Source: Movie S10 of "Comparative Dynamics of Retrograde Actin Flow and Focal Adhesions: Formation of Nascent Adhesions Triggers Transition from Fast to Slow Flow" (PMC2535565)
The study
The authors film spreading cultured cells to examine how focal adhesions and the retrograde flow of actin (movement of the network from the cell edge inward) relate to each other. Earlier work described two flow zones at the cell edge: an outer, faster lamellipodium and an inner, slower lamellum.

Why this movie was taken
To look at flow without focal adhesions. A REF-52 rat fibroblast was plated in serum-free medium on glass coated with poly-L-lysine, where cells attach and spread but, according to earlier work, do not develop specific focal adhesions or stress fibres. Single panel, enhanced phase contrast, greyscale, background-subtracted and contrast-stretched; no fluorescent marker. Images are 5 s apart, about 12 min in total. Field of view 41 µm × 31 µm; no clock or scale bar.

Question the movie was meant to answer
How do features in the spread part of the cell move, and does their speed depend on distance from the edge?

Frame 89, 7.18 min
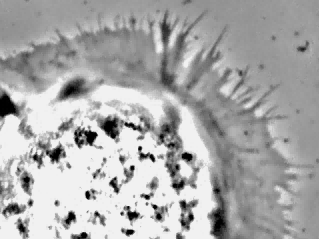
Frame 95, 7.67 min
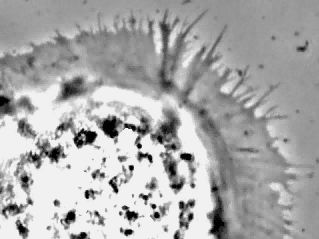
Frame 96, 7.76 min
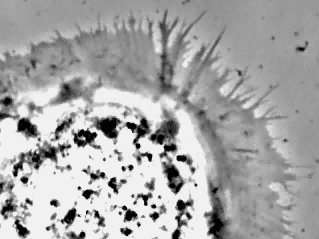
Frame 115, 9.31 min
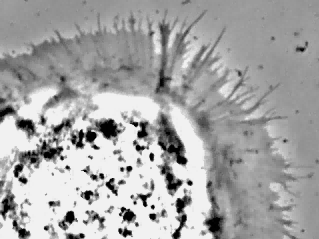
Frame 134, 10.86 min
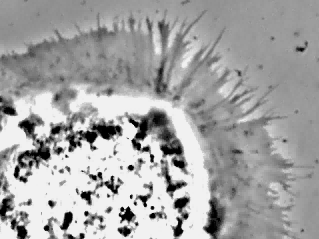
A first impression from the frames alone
The body outline becomes angular, with a corner at the base of the filopodial fan, as if the fan tethers a contracting body. Frames: the body margin is a smooth arc early on. Between about 8 and 11 min it straightens along the top and right flank and meets in a rounded corner at the foot of the fan's main bundle. The margin has withdrawn on both sides, and the corner softens as the late bulge forms. Inference: a body that contracts but is held at one point takes this shape, so the fan may bear load even though this substrate is said not to support specific focal adhesions. The earlier notes treat the skirt widening and the fan's fixed tips separately; the corner suggests one mechanical cause. Uneven thickness and the phase halo could also shape the outline.

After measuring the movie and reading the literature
Cell body margin keeps a corner below filopodia
In one cell, as the thick middle drew back by 2-3 micrometres on two sides, a stretch of its outline under a group of spiky protrusions hardly moved and ended in a corner, but whether those protrusions hold it there was not tested, and material kept flowing through them.

First, the limits: this is one corner in one cell (1 of 1). None of the 4 other movies opened has this substrate or geometry, and the tests that would show a tether (cutting bundles, adhesion stains, myosin inhibition) cannot be made on this file. The shape is seen; the cause is not.

A thick cell body sits inside a thin skirt through which actin features flow inward. The first reader saw the body outline become angular under a fan of filopodia and suggested that the fan tethers a contracting body.

After drift removal, I traced the bright body margin. From frames 16-30 to 116-128 it moved 2.3-3.0 µm on the right flank and 1.5-1.9 µm at the top, but only 0.1-0.5 µm at 55-75° (middle threshold; the other two thresholds leak). The bend at the right end of this stretch grows from 24-32° to 60°, then eases to about 50°; a smooth arc gives 16°.

Three details correct the account. The start is not smooth: another corner at 31-35°, turning 43-51°, exists in frames 1-45 and fades. Much of the withdrawal is in frames 46-95, before the stated interval, and the right flank later advances again. The corner is about 3 µm from the darkest bundle and close to a lighter one, though both bundles stand over the stationary stretch. Frames 95-96 contain an acquisition break, which the corner spans.

For a tether: the early corner lay near a bundle that faded when the corner did. Against: bundles are closely spaced, so nearness means little, and bundles at 40-43° and 49-50° have no corner. Features stream through the fan, at 52-60° faster than in the top skirt, whereas firm adhesion slows flow, as the paper shows for focal adhesions. Flow at the darkest bundle was close to top-skirt speed before the break, and flow does not predict withdrawal over all angles. A stationary node at the bundle foot moved inward around frame 90 without abolishing the corner. A rigid anchor acting through flowing actin is therefore disfavoured; friction, membrane anchoring at fixed tips, or a thickness difference remain.

Fig. 2D prints this cell with the bend visible, uncommented, and measures flow elsewhere. The nearest opened work shows outer contours held at adhesion sites with arcs between. What is left as new is a look-alike at an inner margin on polylysine, in one cell.

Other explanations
1. Load-bearing fan on fixed tips with a contracting body, as proposed (about 25%). For: both main bundles stand over the stationary stretch; dark fold points into the corner (frames 88-125); the early corner at 31-34° lies 1.5-4.5° from a bundle at 29.5° that fades (prominence 29, then 15, then undetected in frames 46-75) as that corner fades. Against: bundles are about 10° apart, so proximity is weak evidence; fan bundles at 40-43° and 49-50° carry no corner; flow in the fan is not slowed; node moved inward while the corner persisted. Fast flow does not exclude membrane tension or tension in a treadmilling bundle.
2. Incidental body shape (about 20%). For: another equally sharp corner early; lobes and folds all round; late right-flank bulge. Against: late corner stays at 52-58° from about frame 61 to 149.
3. Halo, saturation, focus or splice artefact (about 5%). For: saturated body, break at 95-96, only the middle threshold is clean. Against: 1.5-3 µm shifts visible in raw frames, beginning about 50 frames before the break.

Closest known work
Nearest: PMC8391736 (opened passages): contours pinned at adhesion sites form inward arcs between them, line against surface tension. Same: outline held out locally while neighbouring stretches recede. Different: outer cell edge, focal adhesions, patterned matrix. Left as new: only that a similar shape occurs at the inner body margin on polylysine, in one cell, cause unknown.
PMC2535565 (opened): same movie; flow only.
PMC2910478 (opened passages): filopodia proposed to link edge and body myosin; nucleus displaced toward a filopodial base. No corner.
PMC6689027 (opened passages): filopodia adhesion to fibronectin depends on myosin IIA at their bases. Specific matrix.
PMC4167701 (opened passages): REF52 filopodia shaft adhesions on fibronectin. No body shape.
PMC12019219 (abstract opening only): friction from actomyosin flow without focal adhesions, confined cells.

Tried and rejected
Curvature from second derivatives: too noisy; replaced by arm-fit turning angle. First drift attempt failed. Inner/outer half-window flow fits failed (nan) and single-ray negative speeds were discarded; the control recovered 0.5 and 1.0 px/frame as 0.55 and 0.95 but failed at zero speed, because the filter removes static texture, so the flow method cannot report stationary features. The three-ray version uses the same filter. Angles above 90° excluded because dark lobes break the margin. Flow speed as predictor of withdrawal: no correlation. Break at 95-96 as cause of the corner: rejected, the corner precedes it. My first view that the offset from the main bundle counts strongly against a tether: dropped, because the centre-free test shows the main bundle over the stationary stretch. Highest-threshold version of that test: invalid at 25-65°.

